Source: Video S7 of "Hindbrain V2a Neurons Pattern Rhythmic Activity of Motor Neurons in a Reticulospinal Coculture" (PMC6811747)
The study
The authors sort two excitatory mouse neuron types, HB9+ spinal motor neurons (made from embryonic stem cells, HB9:GFP) and Chx10+ hindbrain V2a neurons (from E12.5 Chx10:CFP embryos), grow them alone or together on a layer of cortical astrocytes, and compare their spontaneous activity with and without synaptic blockers.

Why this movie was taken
It is the drug-free baseline for a coculture that was later given the AMPA receptor blocker CNQX and then washed. Cells are loaded with the calcium dye Rhodamine3 (Rhod-3; brighter when calcium rises), the only signal shown, in grey. Green boxes mark HB9+ neurons and the cyan box a Chx10+ neuron, identified beforehand by GFP and CFP. Single field, fluorescence microscope, room temperature, no stimulation. Each pixel's minimum over the recording was subtracted, so steady background is largely removed. Seconds 35–75 of an 80 s recording; playback 20 frames per second. No printed clock or scale bar.

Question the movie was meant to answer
Without any drug, how does calcium behave over time in the boxed neurons of each type and in the rest of the field, and how do they compare with each other?

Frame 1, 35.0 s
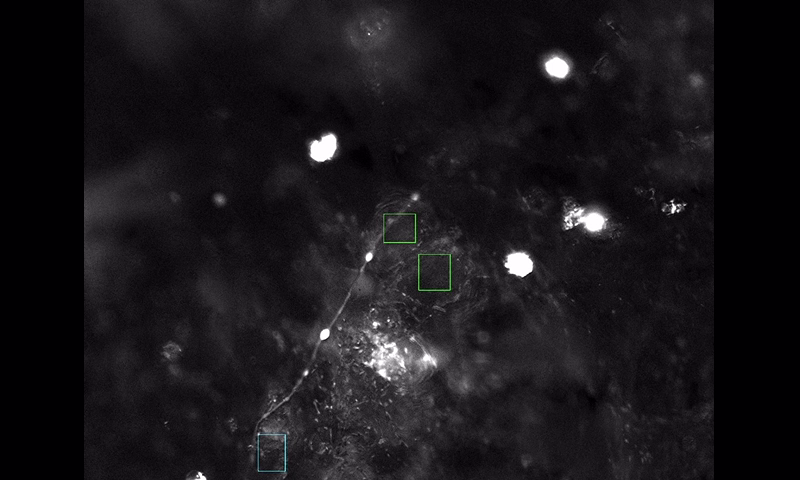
This coculture pairs two glutamatergic neuron types, HB9+ motor neurons and Chx10+ V2a neurons, on cortical astrocytes that support their survival and synapse formation. When a neuron fires, voltage-gated channels admit calcium, and Rhod-3 should brighten quickly, then fade over about a second or more as pumps and exchangers clear it. Glutamate released onto AMPA receptors can recruit partners, so a purely excitatory network may fire in shared bursts. This drug-free baseline shows how often each type fires, and whether they fire together, before CNQX tests how much depends on AMPA transmission.

At this moment both boxed HB9+ neurons and the boxed Chx10+ neuron carry some Rhod-3 signal above their own recorded minima, but no more than the tissue around them. One frame cannot say whether that is calcium left from an earlier event, resting dye not yet bleached, or out-of-focus light from neighbours. A beaded neurite running from near the Chx10+ cell toward the upper HB9+ cell stands out, its swellings brightest; it may hold raised calcium or have shifted slightly, and its owner is unidentified. The few saturated round bodies and the granular patch are also above their own minima, perhaps calcium-loaded, unhealthy or moving cells, so their brightness alone is not evidence of firing.

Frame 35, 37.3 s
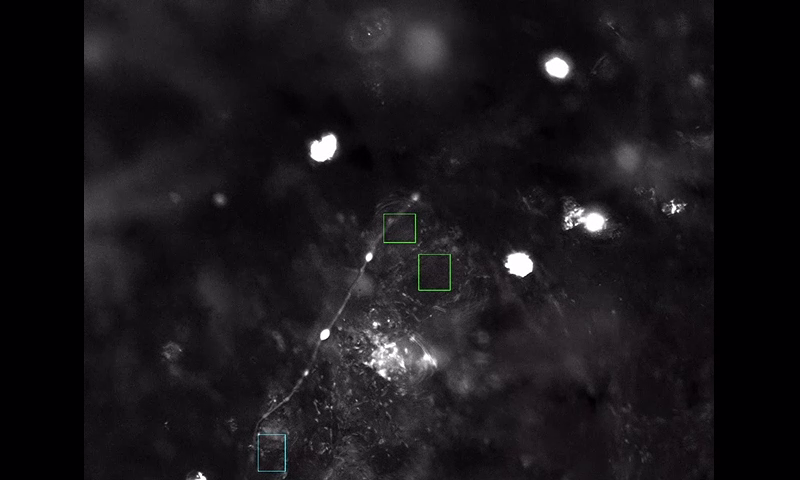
The two boxed HB9+ motor neurons and the Chx10+ V2a neuron do not fire a detectable burst in these 2.3 s. Their Rhod-3 signal, and that of the tissue around them, slides down by about a tenth with no quick rise. This fits a network between bursts, perhaps still clearing calcium from an event before the clip, although bleaching would give the same slow fall. The beaded neurite also fades slightly, and the granular patch holds.

The event here is slow and outside the boxes. Two out-of-focus round bodies beyond the HB9+ neurons light up, each taking about 1.5 s to climb and reaching near its plateau by 37 s. In one, the signal starts in a tapered process beside the body at about 35.7 s and fills the round soma within the next second, after which the soma stays in place. The other first appears as an elongated glow and grows rounder with only a small shift. Calcium rising in a process and then a soma is what an astrocyte releasing stored calcium would show, so these are probably glial transients. Loose cells drifting into focus are less likely, and slowly responding out-of-focus neurons cannot be excluded. The boxed neurons do not respond.

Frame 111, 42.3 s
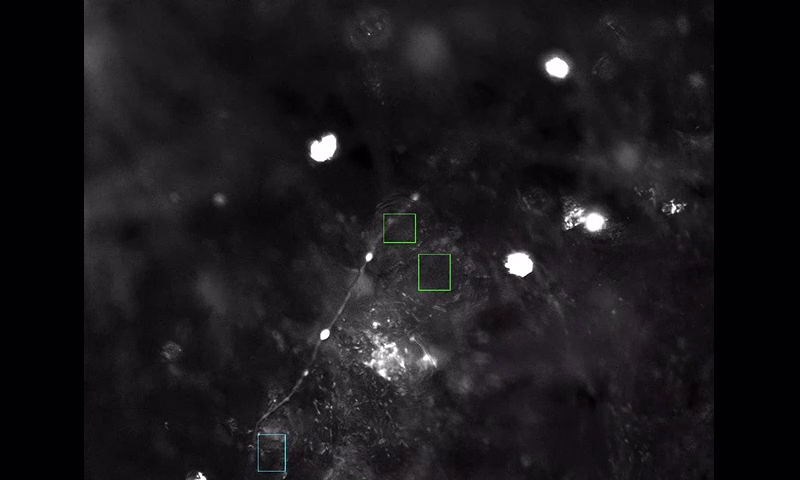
All three boxed neurons, both HB9+ motor neurons and the Chx10+ V2a neuron, brighten together at about 40 s, and so does much of the neuronal tissue around them. This is probably a network burst. Rhod-3 climbs in about half a second to a second, holds for roughly a second and by 42.3 s has lost about half of the rise, the fast-up, slow-down shape of spike-driven calcium entry. The half-rise falls between about 40.1 and 40.3 s in all three boxes and across the whole field, so neither type leads at this time resolution. The rise traces thread-like neurites, small round cells and the dense neuropil between the HB9+ and Chx10+ cells, as expected when recurrent excitation recruits a connected population.

The boxed signals rise by only about 15 to 27%, and the lower HB9+ and Chx10+ somata brighten no more than their surroundings, so glow from neighbouring neurites may contribute to those boxes.

The two bright blurred bodies beyond the HB9+ neurons take no part: they peak near 38 s and then decay smoothly through the burst. That separates them from the neurons, supports slow glial calcium, and argues against a lamp flicker. The beaded neurite's shaft continues to fade.

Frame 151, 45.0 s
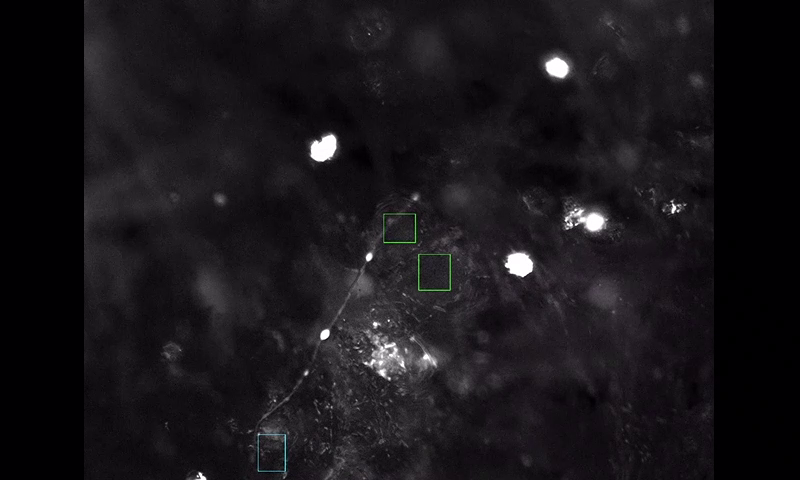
The boxed HB9+ motor neurons and Chx10+ V2a neuron finish recovering from the 40 s burst, their Rhod-3 signal sinking back to the pre-burst level or below by about 44 s as pumps and exchangers clear the calcium. No second burst follows, so the network is in the quiet gap between events, when excitatory synapses and spike currents would recover. The lower HB9+ box then creeps up slightly from about 44.3 s, too slowly for a burst and in step with brightening tissue nearby, so this may be light from its neighbours.

Slow activity continues outside the boxes. A blurred body beyond the lower HB9+ neuron brightens progressively from about 43 s and is still climbing at 45 s without moving. A second, just beyond the upper HB9+ neuron, begins at about 44 s and is about halfway up by 45 s, with its centre shifting only slightly. Rises lasting seconds in place fit calcium release in out-of-focus cells, probably astrocytes, better than drift. The two bodies that lit up at 36 s now fade where they stand, one by more than half, as cells clearing calcium would. These events run on their own separate clocks, neither timed to the neuronal burst nor followed by one within this interval.

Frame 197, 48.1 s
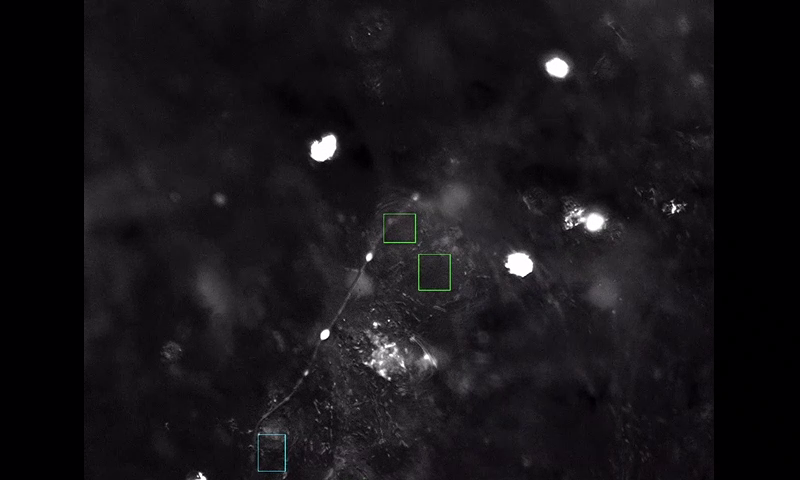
The neurons remain between bursts. The Chx10+ V2a neuron and the neuropil near it drift down, with no fast shared rise since the burst at 40 s. The two HB9+ boxes do gain signal: the lower one is mildly raised, and the upper one climbs by about a third from 47 s, mostly near 47.4 s. This coincides with a patch of blurred tissue lighting up right beside the upper HB9+ neuron and partly overlapping its box, so scattered light from that neighbour is the likelier source. Private activity in the HB9+ neuron cannot be excluded.

The neighbouring event looks glial. The blurred body beyond the upper HB9+ neuron brightens steeply until about 46.3 s and then levels off near 48 s. As it does so, the adjacent patch rises in about half a second, as if calcium had passed from one cell or territory to the next. Astrocytes can spread calcium this way, through gap junctions or released ATP, although this movie does not identify the cells or the signal. The body beyond the lower HB9+ neuron also keeps rising slowly, while the two that lit first are now nearly back to baseline. The beaded neurite's shaft keeps fading, with about a third of its contrast lost since 35 s.

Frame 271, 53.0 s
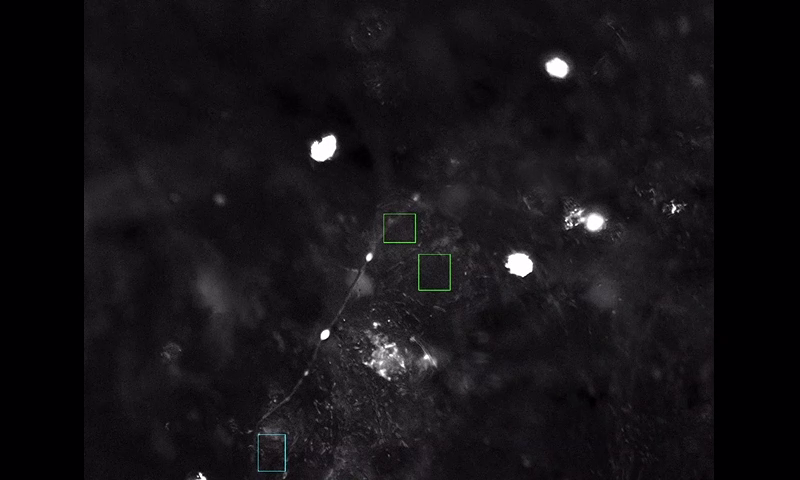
A second shared burst opens this interval. Both HB9+ motor neurons and the Chx10+ V2a neuron brighten together from about 48.4 s, reaching half of the rise at 48.6 to 48.7 s and peaking near 50 s, before falling back over the next 2 to 3 s. The same neurites, small round cells and dense neuropil that rose at 40 s rise again, with no measurable lead by either type. Repeated recruitment of one set of structures is what a recurrently connected excitatory network should produce, about 8.5 s after its previous event.

The upper HB9+ box reaches its brightest level of the clip so far, but part of that is the glow already present from the blurred patch beside it. Adding a burst to this local background makes its event look larger than the Chx10+ neuron's; the added rise was similar at 40 s.

The blurred body beside the upper HB9+ neuron does not jump with the burst. It peaks near 48 s and fades in place, with roughly a third of its rise left at 53 s, and the one beyond the lower HB9+ neuron declines more slowly. A rise and fall over about 10 s with little travel fits an out-of-focus astrocyte. The beaded neurite's shaft continues its slow fade.

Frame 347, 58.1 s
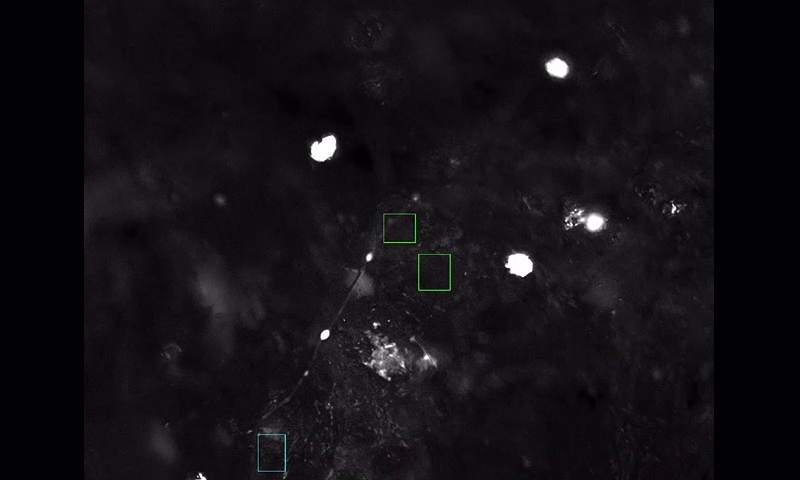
The boxed HB9+ motor neurons and Chx10+ V2a neuron rest between bursts through this whole interval. Their Rhod-3 signal settles smoothly after the 48.5 s event, with no fast rise in any box or in the surrounding neurites. An interval this quiet shows that the network does not fire continuously: after each burst, synaptic depression, calcium-activated potassium currents or both probably hold it back until excitability recovers. The movie does not show which.

Glial-like activity goes on without the neurons. A diffuse body to the side of the Chx10+ neuron begins to brighten at about 53.3 s, climbs over roughly 3 s to a peak near 57 s and then starts to fade. It rises and turns over while the neurons stay quiet, so it needs no network burst at that moment. The bodies beyond the HB9+ neurons keep clearing their signal in place.

The beaded neurite keeps losing contrast along its shaft, now about two thirds below its starting level, while its largest swelling stays saturated. Steady bleaching or slow calcium clearance could do this, since a structure that dims steadily approaches its own subtracted minimum late in the recording.

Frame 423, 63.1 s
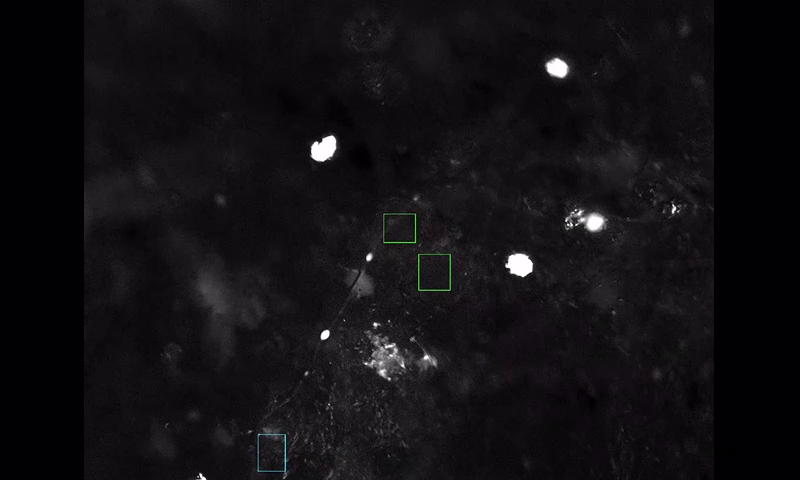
The network bursts a third time. Both HB9+ motor neurons and the Chx10+ V2a neuron rise together from about 59.3 s, all reach half of the rise at about 59.7 s, peak between 60.5 and 61 s and decay as the interval ends. What lights up is again the neurites, small round cells and neuropil around the boxes, in nearly the same spatial pattern as the second burst, so the faint brightening beside the HB9+ neurons is this burst and not a change of focus. The tissue also does not move measurably as it brightens.

This event follows the previous one by about 11 s. Matching timing in both types fits shared excitatory drive, but with half-rises separated by less than a tenth of a second or so, the movie cannot say which type starts the burst. The boxed somata still brighten about as much as their surroundings, so the boxes may partly report nearby neurites.

The diffuse body beside the Chx10+ neuron fades through the burst instead of joining it. Far beyond the HB9+ neurons, a round body begins a slow rise, at the spot where one lit up at 36 s, so this is probably the same out-of-focus cell, likely an astrocyte, starting a second transient. The beaded neurite's shaft, already faint, changes little.

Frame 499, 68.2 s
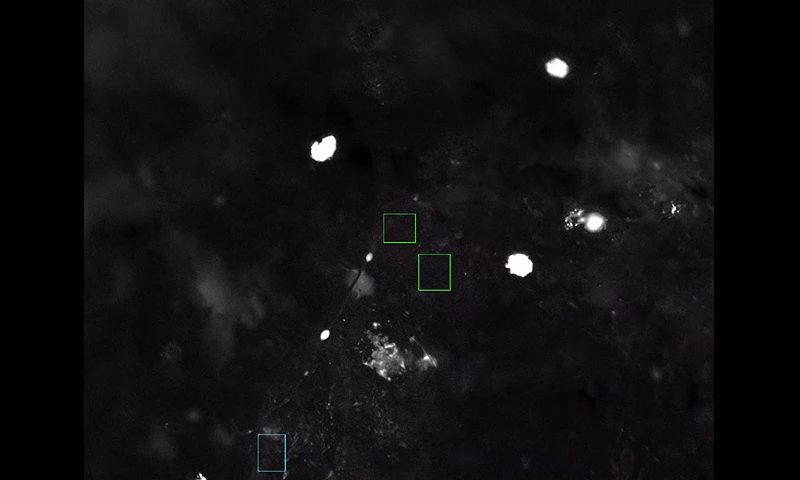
The boxed HB9+ motor neurons and Chx10+ V2a neuron are between bursts again, with signal easing down after the 59.5 s event and no fast rise in the boxes or the surrounding neurites. This pause continues the pattern of brief shared bursts separated by long quiet gaps.

The slow event is the round body far beyond the HB9+ neurons. It brightens gradually through the whole interval and is close to its peak by 67.5 s. It occupies the same place as a body that lit up at 36 s and faded by about 47 s. A second rise at a fixed site argues strongly for a calcium transient in a resident out-of-focus cell, and against debris drifting through focus. A rise of several seconds fits an astrocyte better than a neuronal burst. Diffuse tissue at the far edge of the field, which also rose and fell earlier in the clip, starts another slow rise at about 66.5 s. The two repeats start several seconds apart, so these signals look local to each cell.

The beaded neurite's shaft and the fine specks near the granular patch fade a little further, which fits continued bleaching or slight defocus better than clearance in one neurite.

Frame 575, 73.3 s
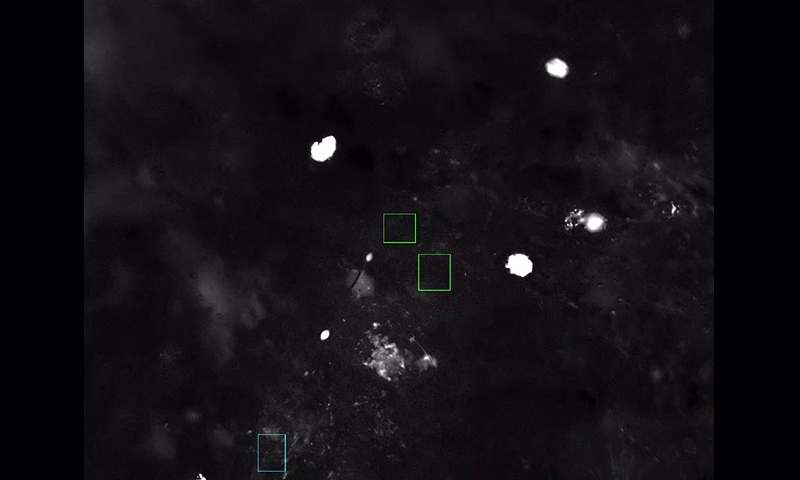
A fourth shared burst occurs. Both HB9+ motor neurons and the Chx10+ V2a neuron begin to brighten at about 69.4 s, reach half of the rise at 69.7 to 69.8 s, peak between 70.5 and 71 s and recover much of the way by 73.3 s. It comes about 10 s after the third event. The tissue between the HB9+ neurons, the texture near the Chx10+ cell, the specks above the granular patch and fine fibres in distant tissue all rise in the same instant. These are probably neurites, varicosities and small neurons of one network, since almost the same map lit up at 59.5 s.

A focus or position change is a poor explanation, because the tissue does not shift as the burst starts, and because the signal rises abruptly and decays slowly. The diffuse body far beyond the HB9+ neurons also fails to jump; it passes its peak and fades on its own slow course, as expected of a glial calcium transient.

The beaded neurite's two large swellings persist, while little of its shaft stands out from the tissue. The shaft shows no clear burst of its own above the surrounding neuropil, so it remains uncertain whether this process belongs to the active network.

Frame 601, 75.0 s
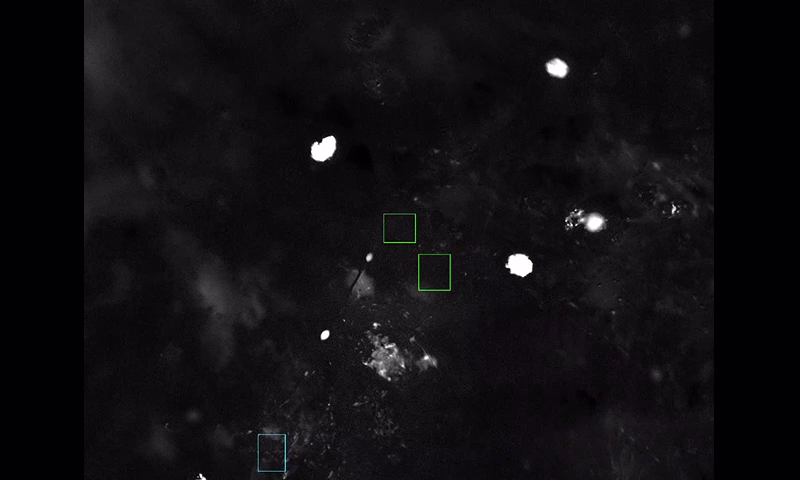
The boxed HB9+ motor neurons and Chx10+ V2a neuron end the clip in recovery, their calcium signal finishing its decline from the 69.5 s burst and no new event starting. Over the clip they have joined four shared bursts, at about 40, 48.5, 59.5 and 69.5 s, with gaps of about 8.5 to 11 s, and no boxed neuron has clearly missed one. Both types therefore behave as members of one rhythmically bursting network. Because each pixel's minimum was subtracted, the low signal now shows a return toward baseline, not an absolute calcium level.

The common timing fits recurrent glutamatergic excitation, which CNQX should weaken if AMPA receptors carry it. The clip itself does not prove this, because gap junctions or an unseen common driver could also synchronize cells. Isolated single spikes between bursts may go undetected.

The neurite's shaft does not recover, while its two large swellings and part of the granular patch stay bright; the slow diffuse signals change only slightly.

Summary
HB9+ motor neurons and Chx10+ V2a neurons share an astrocyte layer and burst together. From 35 to 75 s, both boxed HB9+ neurons and the boxed Chx10+ neuron brighten in the same four events, starting near 40, 48.4, 59.3 and 69.4 s. Each rises mostly within about a second and falls by half over the next 1 to 3 s. Neurites, small round cells and neuropil across the field rise with them, in a similar pattern each time. Spike-driven calcium entry in a recurrently excited network explains this best. In other cultured networks, near-synchronous bursts also recur about every 10 s [PMC3866384].

A second, slower kind of activity runs beside it. Out-of-focus round bodies brighten over about 1.5 to 6 s and fade over 5 to 10 s or more, each at its own time, without jumping when the neurons burst. One far beyond the HB9+ neurons lights at 36 s and again from 60 to 68 s at the same spot. These are probably astrocytes. A beaded neurite loses its shaft signal gradually from the start while its large swellings persist, and much of the background dims too, so bleaching or slight defocus probably contributes.

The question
Without drug, calcium in both neuron types is quiet between events and rises in shared bursts about every 8.5 to 11 s. No boxed neuron clearly misses one, and the half-rises fall within about a quarter of a second, with no consistent leader. The rest of the neuronal tissue joins in, whereas the glia-like bodies follow separate slow time courses.

The movie answers the question well for timing and less well for size. The comparison rests on two cells against one. The lower HB9+ and Chx10+ somata brighten no more than their surroundings, so their boxes may include light from neighbours, and the upper HB9+ box is lifted near 48 to 50 s by a blurred patch beside it. Minimum subtraction hides absolute calcium, isolated spikes could be missed, and the first 35 s and last 5 s are not shown. Synchrony fits AMPA-mediated recruitment but does not prove it.

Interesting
First, the two cell types share every burst. Recurrent glutamate release is the likely cause. In a companion recording with CNQX, in a different field, the field-wide bursts are absent while one boxed HB9+ neuron keeps making small events alone; after washout, field-wide bursts return about every 12 to 13 s. In spinal cord cultures CNQX likewise abolishes network bursts but leaves asynchronous intrinsic firing at about a third of electrodes [PMC7198714]. Confidence that these are network bursts is high; which type starts them is unknown. Faster imaging, paired patch clamp and silencing one type would test that.

Second, glia-like transients are not locked to the bursts. One begins about 4 s before the 48.4 s burst and seems to spread to a neighbouring patch beside the upper HB9+ neuron, but others rise in quiet gaps. A companion recording of astrocytes alone shows local, slow transients and no field-wide bursts. Confidence that these are astrocytes is moderate. An astrocyte-targeted indicator with confocal imaging and store depletion would test it.

Third, the neurite's large swellings stay bright after its shaft fades. They could be stressed varicosities or simply hold more dye, and their saturation would hide changes. Confidence is low; ratiometric imaging with a membrane marker would help.

